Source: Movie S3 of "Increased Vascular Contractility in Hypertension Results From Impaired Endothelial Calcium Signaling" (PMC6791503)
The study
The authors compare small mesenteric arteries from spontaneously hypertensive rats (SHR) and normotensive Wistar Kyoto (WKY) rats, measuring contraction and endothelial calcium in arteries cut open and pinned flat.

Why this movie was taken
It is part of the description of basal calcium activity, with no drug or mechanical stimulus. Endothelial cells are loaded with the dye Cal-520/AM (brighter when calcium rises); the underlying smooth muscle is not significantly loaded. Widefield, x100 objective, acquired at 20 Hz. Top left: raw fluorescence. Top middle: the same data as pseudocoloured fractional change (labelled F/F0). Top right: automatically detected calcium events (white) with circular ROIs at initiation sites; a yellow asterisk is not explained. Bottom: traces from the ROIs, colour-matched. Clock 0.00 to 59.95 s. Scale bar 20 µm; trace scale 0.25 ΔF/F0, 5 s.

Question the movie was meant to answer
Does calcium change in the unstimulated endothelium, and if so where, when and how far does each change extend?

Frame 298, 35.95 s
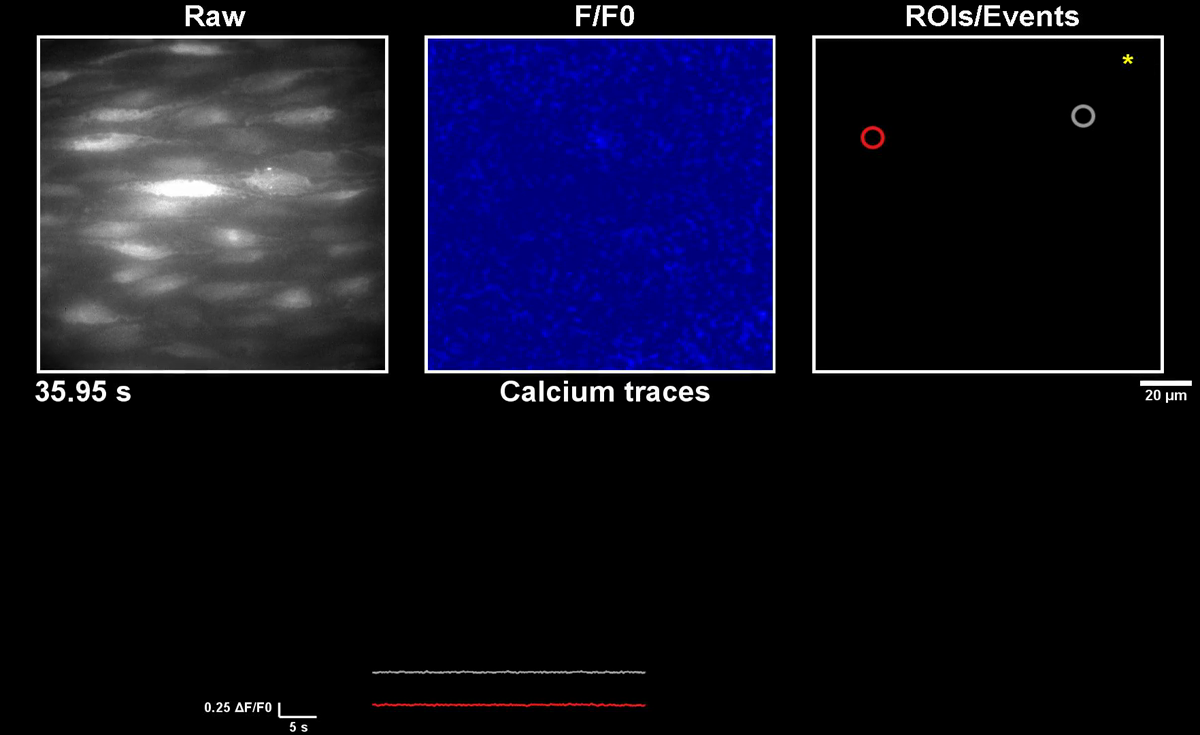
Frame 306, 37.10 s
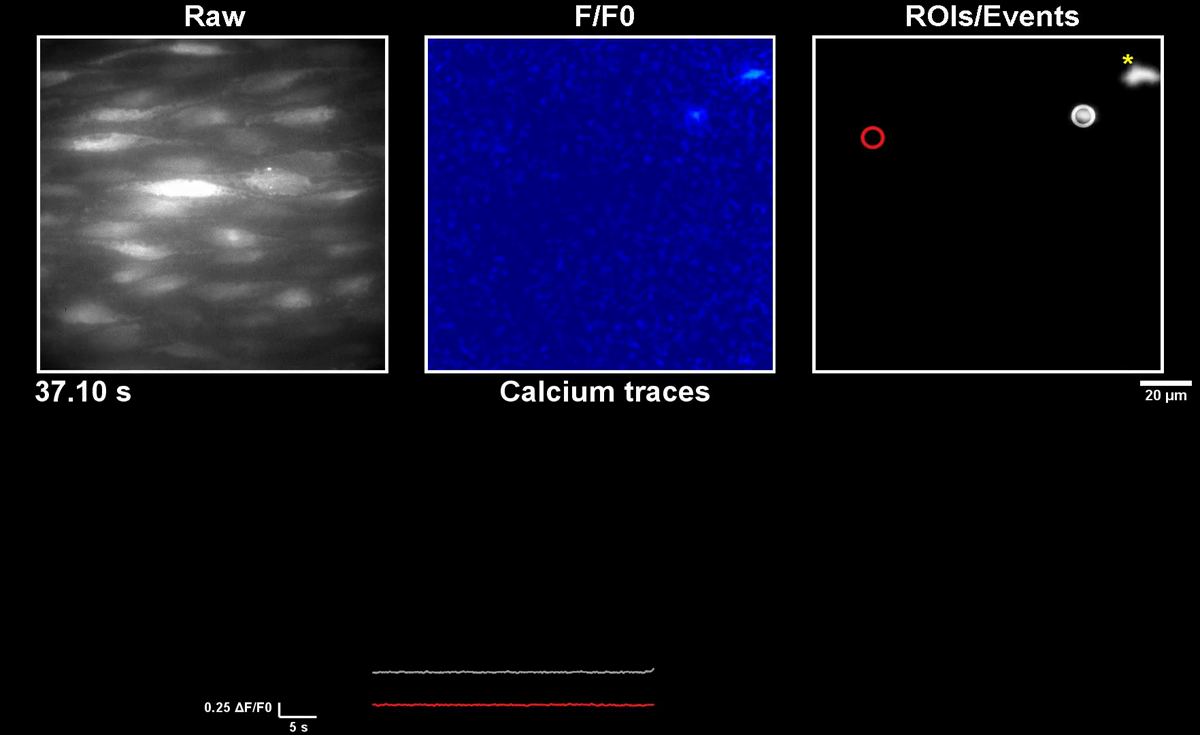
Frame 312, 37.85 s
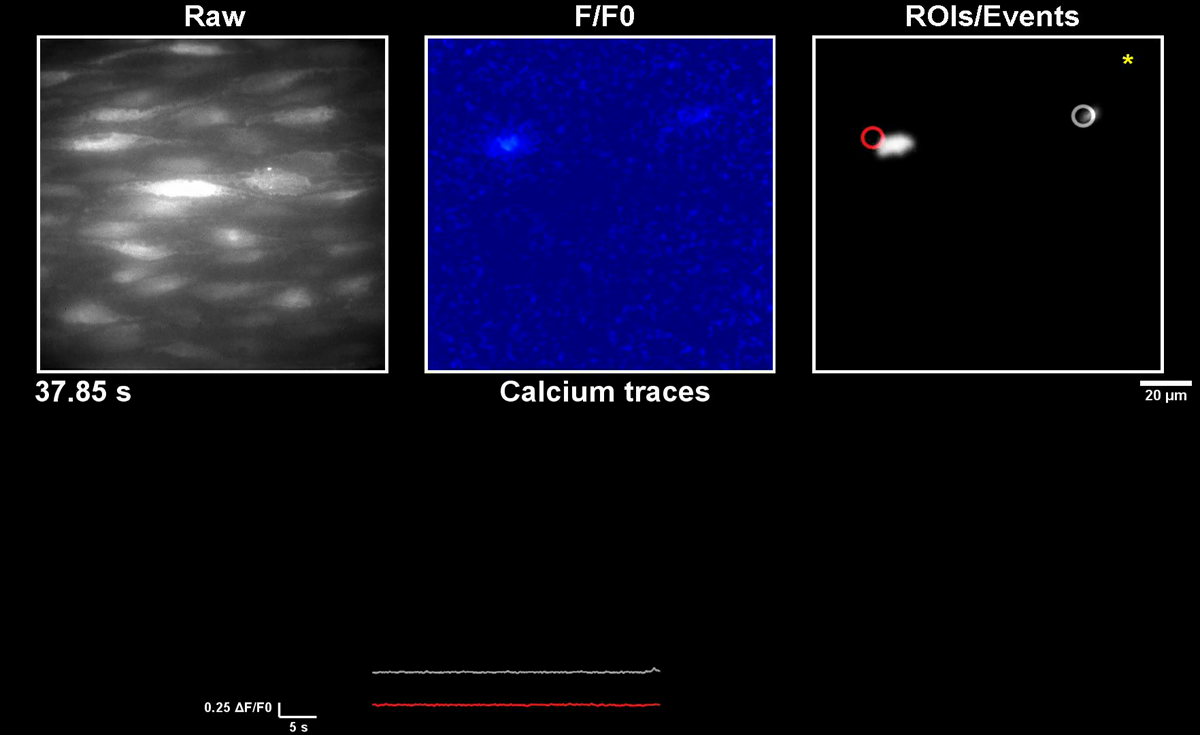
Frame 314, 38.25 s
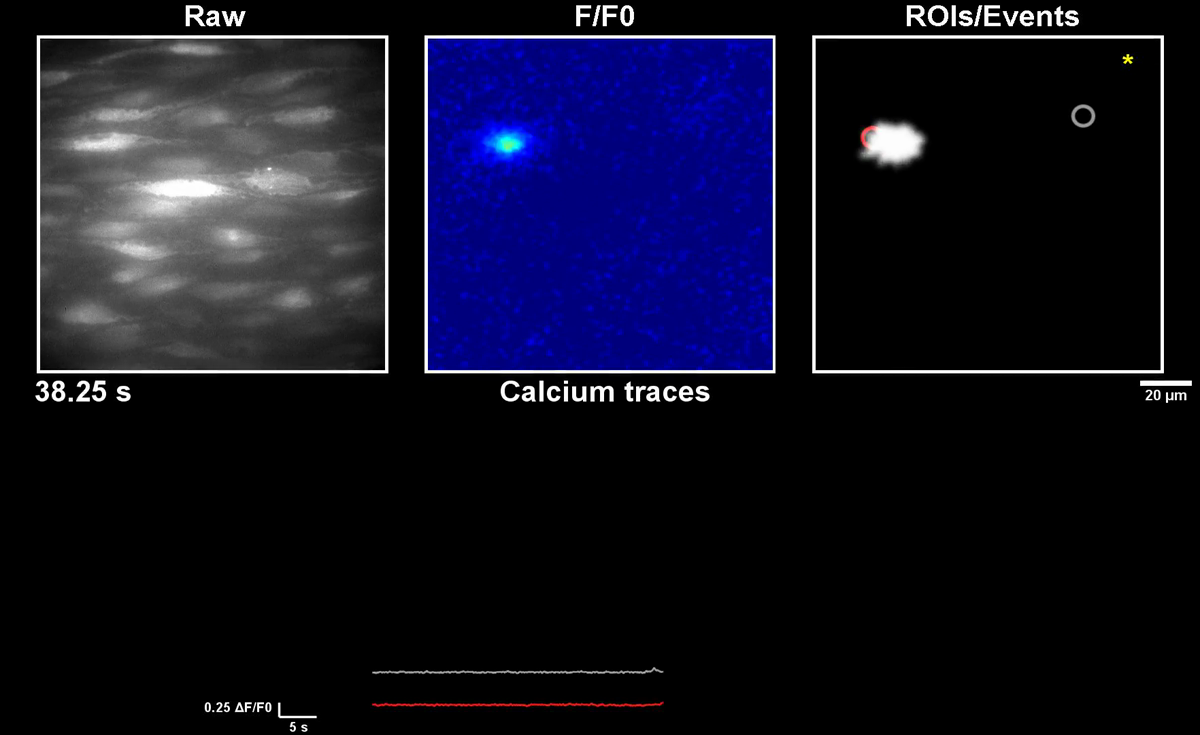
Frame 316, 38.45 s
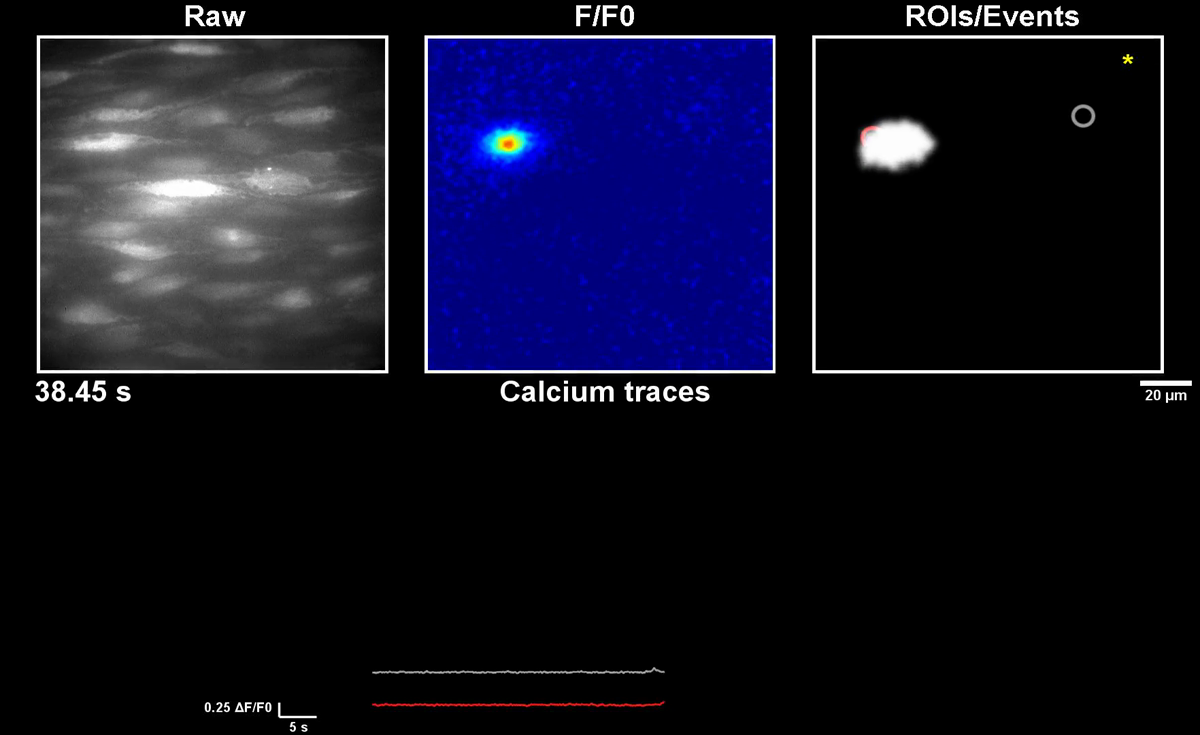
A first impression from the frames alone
A weak mid-sheet rise lies about midway between the second and third sites and precedes both by about 1 to 1.5 s. Seen in frames: the mid-sheet spot is visible at 35.95 s (the notes place its onset near 35.6 s). The second site then starts between 36.7 and 36.95 s and the third shows haze at about 37.0 s. Measured roughly on the sheets with the 20 µm bar, the spot is just under 40 µm from each. The notes dismissed a link because the second and third sites are about 75 µm apart and start almost together. A common source midway would remove that objection: near-simultaneous starts at equal distances are what a signal spreading both ways at very roughly 30 to 40 µm/s would give. Inference: a messenger such as IP3 passing through gap junctions, or a brief local trigger, could raise excitability without a visible calcium wave. Against it: this is one occurrence, the mid-sheet rise is very weak, and the more distant repeating site fires at about 36.5 s, too early for the same front, so it would have to be on its own rhythm. Chance remains quite possible.

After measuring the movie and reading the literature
Three resting calcium flickers, most likely a coincidence
In one recording of an unstimulated artery lining from a hypertensive rat, a faint calcium flicker is followed within about a second by two others roughly 40 µm away on either side; the sequence was seen once, and whether the first flicker has anything to do with the others cannot be told.

Resting endothelium in rat mesenteric arteries flickers: small regions of cells release calcium without any stimulus. The question was whether one faint flicker in a hypertensive sheet set off two others on either side of it. No test in these movies can show cause: that needs uncaging or block, and there is no second hypertensive recording.

The faint flicker is real. It rises at 35.65-35.80 s, peaks at 36.0 s and fades by about 36.7 s without moving. It is present in raw fluorescence and in the ratio panel, and the authors' detector marks it once. Tissue shift does not explain it. It lies 39 µm from the second site, 36 µm from the bright core of the third and 45 µm from the third's marked initiation point.

It precedes both. The second site starts sharply between 36.70 and 36.95 s. The third has a weak foot whose start could be anywhere from 36.2 to 37.35 s, and its core rises from 37.35 s. In the raw data both sites are slightly raised already at 36.2-36.7 s. The order of the two is therefore unresolved, and I withdraw an earlier claim that it contradicts distance.

Between the sites there is no clear signal. Four of six discs along the path are quiet; two, each about 10 µm from a flicker, are marginally raised. A rise half the size of the faint flicker would have been seen everywhere, but one of 15% would usually have been missed.

Is the timing more than luck? For these three sites alone, luck gives a span this short in 0.13% of draws; allowing for four or five sites raises that to about 1-3% for a 1.5-2 s window. The cluster was picked after the fact and happened once. In the busier normotensive movie, onset pairs 30-60 µm apart are at chance at all three thresholds, and none of 29 suitable site arrangements shows the pattern, though so few were expected that this is a weak test. Pairs 60-150 µm apart within two seconds are in modest excess (p 0.007-0.06), which leaves a loose field-wide influence open.

The paper treats such events as local; its figure of this recording has no mark at the faint spot. The same group reports rare apparent basal spread to neighbouring cells, and evoked waves that do not rely on gap-junction diffusion.

Seen: one real, earlier, roughly central flicker. Untested: any link. Coincidence is the most likely account (about 70%, inference), ahead of a shared influence (about 18%) and an unseen spread (about 10%).

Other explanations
1) Unseen messenger spreading both ways from mid: about 10%. For: mid first, both within about 1.3 s, rough midpoint, possible near-simultaneous weak feet. Against: 1 occurrence; 0 of 29 S2 geometries (weak test); no clear rise between. The silent gap excludes only rises of about half the mid event or more (detected in 100% of injections at all six discs); at 15% of mid, detection was only 16-24% in four discs.
2) Shared field-wide influence (flow, mechanical, paracrine): about 18%. For: all four sites start between 35.65 and 36.95 s; S2 pairs at 60-150 µm within 2 s exceed shuffles (55 against 35.3, p 0.007; 59 against 44.1, p 0.023; 31 against 22.9, p 0.06). Against: no excess within 1 s (p 0.09-0.48), no correction for the windows tried, no tissue shift.
3) Mid spot is noise or display artefact: under 2%.

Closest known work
Nearest: PMC6341391 (opened, passages), same group and preparation: basal IP3 events, mostly partial waves within one cell, repeating sites, and 'on rare occasions' apparent spread to neighbouring cells. Same: event types. Left as new: only an unproven timing link between sites about 40 µm apart, seen once.
PMC6791503 (opened): source; same events, no inter-site timing found.
PMC12243451 (opened, passages): uncaged IP3 gives a visible radial wave at 70-73 µm/s, with neither calcium nor IP3 diffusion through gap junctions significant. Differs: evoked, visible; argues against the reader's gap-junction route.
PMC9170162 (opened, passages): agonist-driven correlated clusters and shortcuts to nonlocal cells. Gives some plausibility to long links; differs in being agonist-driven.
PMC9328419 (opened, passages): evoked intercellular waves and gap-junction blockers.

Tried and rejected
My first draft argued that onset order contradicts distance (third before second). Resampled onsets put the third foot anywhere from 36.2 to 37.35 s and raw data show a weak foot at both sites, so I withdraw that argument.
My first draft used the 12-30 µm S2 excess as proof that the pair test detects coupling. With interior sites it is p 0.018, 0.278 and <0.002 at three thresholds for 1 s, so it is threshold-dependent, and it may be two ends of one cell.
Whole-field motion: rejected; the first phase-correlation run returned exact zeros and was discarded. Focus: sharpness shows no jump.
Travelling calcium signal: none in the kymograph, but sensitivity is limited and 2 of 6 discs were marginally raised.
Random geometry gives a near-equidistant leader at over 120 degrees in 1.4% of triples; it was not combined with the timing odds because the leader and cluster were chosen after seeing the movie.
One S2 script stopped with an error after saving its events; only the motion part was lost and redone in a check.

